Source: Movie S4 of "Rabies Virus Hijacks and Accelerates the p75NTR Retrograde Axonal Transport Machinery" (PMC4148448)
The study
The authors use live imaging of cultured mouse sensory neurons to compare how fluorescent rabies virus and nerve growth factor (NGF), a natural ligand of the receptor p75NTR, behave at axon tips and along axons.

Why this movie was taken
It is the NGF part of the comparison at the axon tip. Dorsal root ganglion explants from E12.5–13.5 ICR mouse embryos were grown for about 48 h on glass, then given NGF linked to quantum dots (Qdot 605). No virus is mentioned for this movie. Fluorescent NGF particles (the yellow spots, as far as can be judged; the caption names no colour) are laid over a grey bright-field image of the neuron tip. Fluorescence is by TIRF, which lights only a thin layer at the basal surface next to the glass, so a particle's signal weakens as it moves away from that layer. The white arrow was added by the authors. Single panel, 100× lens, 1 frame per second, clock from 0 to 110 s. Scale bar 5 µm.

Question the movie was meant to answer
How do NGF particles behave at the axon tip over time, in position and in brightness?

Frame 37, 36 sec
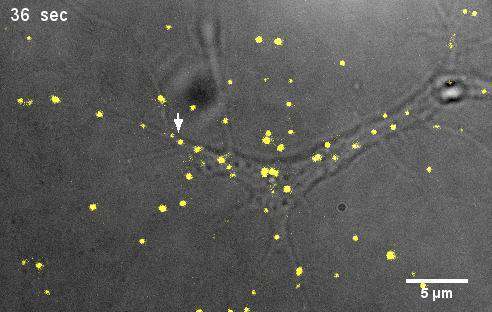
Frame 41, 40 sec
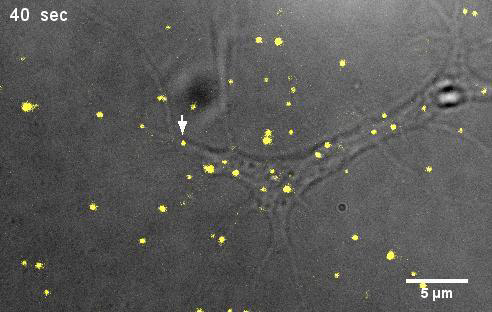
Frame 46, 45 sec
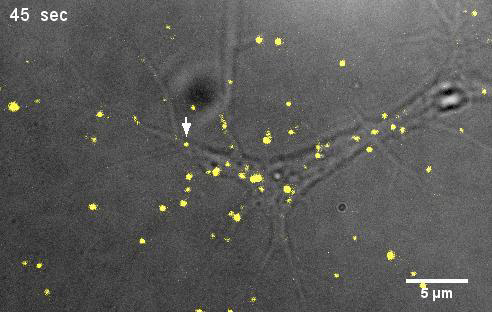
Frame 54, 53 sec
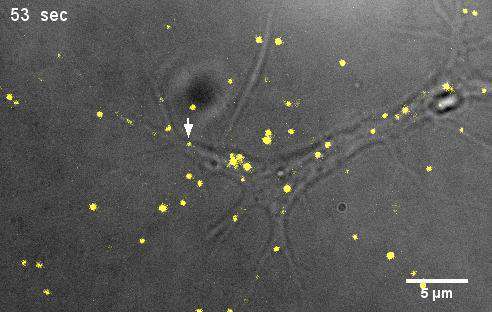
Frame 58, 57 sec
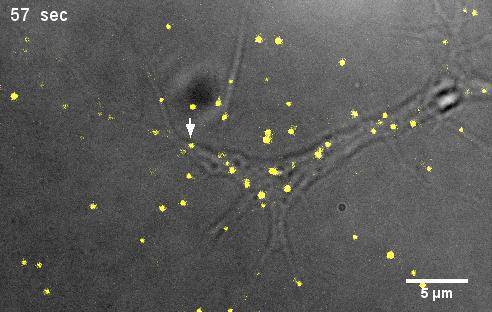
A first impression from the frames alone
The drifting NGF complex loses TIRF signal gradually over tens of seconds, then disappears. Frames: the particle is smaller and weaker after about 36 s, weaker still by 78-85 s, and undetectable at its place from 93 s, while many fixed particles off the cell keep their appearance. Blinking is abrupt, so a long decline that accompanies inward travel needs another cause. Inference: either the complex slowly leaves the basal layer because the membrane rises toward the growth cone, or it is being internalised. A decline starting well before final loss would suit a rising membrane or slow invagination better than a single rapid endocytic event. The overlay is thresholded, so the fractions are rough.

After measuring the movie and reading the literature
One NGF spot dims in stages, then vanishes
One fluorescent NGF spot (1 of 1 followed) drifting from a filopodium into a nerve tip gets dimmer before it is lost, but it drops, stays about level for 40 seconds and then flickers out rather than fading smoothly, and blinking of the label could explain part of this.

What cannot be tested comes first. This is one NGF particle in one overlay movie, thresholded and compressed, with no membrane marker, no surface quencher and no second NGF movie. Cause, whether rising membrane, invagination or label behaviour, is therefore inference for the first reader, for the authors and for me.

NGF bound at a sensory axon tip is carried inward on the surface before uptake, and in TIRF uptake should appear as dimming. The arrowed particle does dim: to 0.54 of its earlier level at 36-77 s and 0.21 at 78-86 s, while all 37 fixed particles keep medians of 1.03 and 1.01. The loss is not due to field-wide bleaching or defocus.

The course is not the gradual decline proposed. Signal falls by about 35% across 37 s, then shows no trend for some 40 s (rho -0.03) although the particle keeps drifting inward. It nearly vanishes at 54 s, recovers by 60 s, weakens from 78 s, rebounds at 88 s and first reaches zero at 90 s. Two steps fit better than a line, and 0 of 60 simulated lines matched that preference. With crowded frames removed the preference is weak, and an exponential does about as well as a line. A companion spot beside the particle until 36 s may contribute to the first drop.

Two results speak against any special cause. Among fixed particles, 20 of 37 have a 15-second stretch below 0.6 of their own maximum, so lasting dimness needs no inward travel; but only 1 of 37 is low in both windows. And a spot appears 0.6 µm from the last position at 95-100 s, so the final disappearance may not be final. Against a rising membrane, other rim detections can be as bright as the target was early on, but their height is unknown.

The paper calls uptake a gradual decrease lasting 13.25±1.58 s for NGF; the final 12-13 s loss fits. Fig 3B is frame 60 of this movie, mirrored. Fig 3D shows a flat then falling NGF trace, and Fig 4C a fall, plateau, late rise and fall for virus with p75. Arrowed virus particles in S3 and S5 also dip and recover (coarse). Rearward drift of NGF is known, and so is Qdot blinking on surface receptors.

The dimming is real and belongs to the authors' result. What remains is a caution: in this particle the loss is staged and partly reversible.

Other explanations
1. Qdot intermittency, alone or followed by unbinding, about 30%. For: 20 of 37 fixed particles show 15-s dim or dark stretches with no inward travel; the dip at 54 s and rebound at 88 s are reversible; surface Qdots blink to background in PMC3934987. Against: only 1 of 37 is low in both windows (0.6 or less, then 0.3 or less), and that one is dark in both rather than partly dim. Some fixed spots may have been joined or left by others, so 20 of 37 is an upper bound for blinking.
2. Membrane rising along the path (first reader), about 12%. For: net loss with inward travel; 13 other detections on the rim include six below 2000. Against: no decline over about 20 px of inward travel at 36-77 s; recoveries; other rim detections reach 3300-3560 and their median (2155, n=13) is not below the filopodium base (1921, n=13). Their identity and height are unknown, so this is not a strong refutation.
3. One slow invagination over tens of seconds, about 8%. Same evidence against; no marker separates uptake from height.
4. Field-wide bleaching or defocus, under 5%: 37 fixed particles hold median 1.03 and 1.01.

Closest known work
PMC4148448 (opened), nearest: same movie; gradual TIRF loss taken as NGF uptake, about 13 s. Left as new: only that in this 1 particle an earlier drop and plateau come before the final fade; Fig 4C already shows such a shape for virus/p75.
PMC4307343 (opened), review describing Tani 2005 (not opened itself): NGF drifts rearward on chick DRG growth cones at about 4 µm/min before uptake; here about 3 µm/min. The passages read describe no staged brightness loss.
PMC3934987 (opened): surface Qdot-receptors blink to background, internalised ones are brighter and steady; supports the blinking rival. Different receptor and cell.
PMC5401915 and PMC4735336 (openings only): single endocytic events by TIRF in plants; NGF number per axonal vesicle. General relation only.

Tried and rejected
Unguided tracking jumped to other spots (discarded). Merged components inflated the decline at 16-35 s; fixed aperture and neighbour-free frames used instead. The reference set of 25 was selected; redone on all 37, which withdrew my claim that fixed spots never dim lastingly. Field-wide bleaching and defocus rejected. Arrow covering the spot rejected. Fig 3B inset matching failed. The line simulation used all frames with independent residuals and did not test an exponential decay.

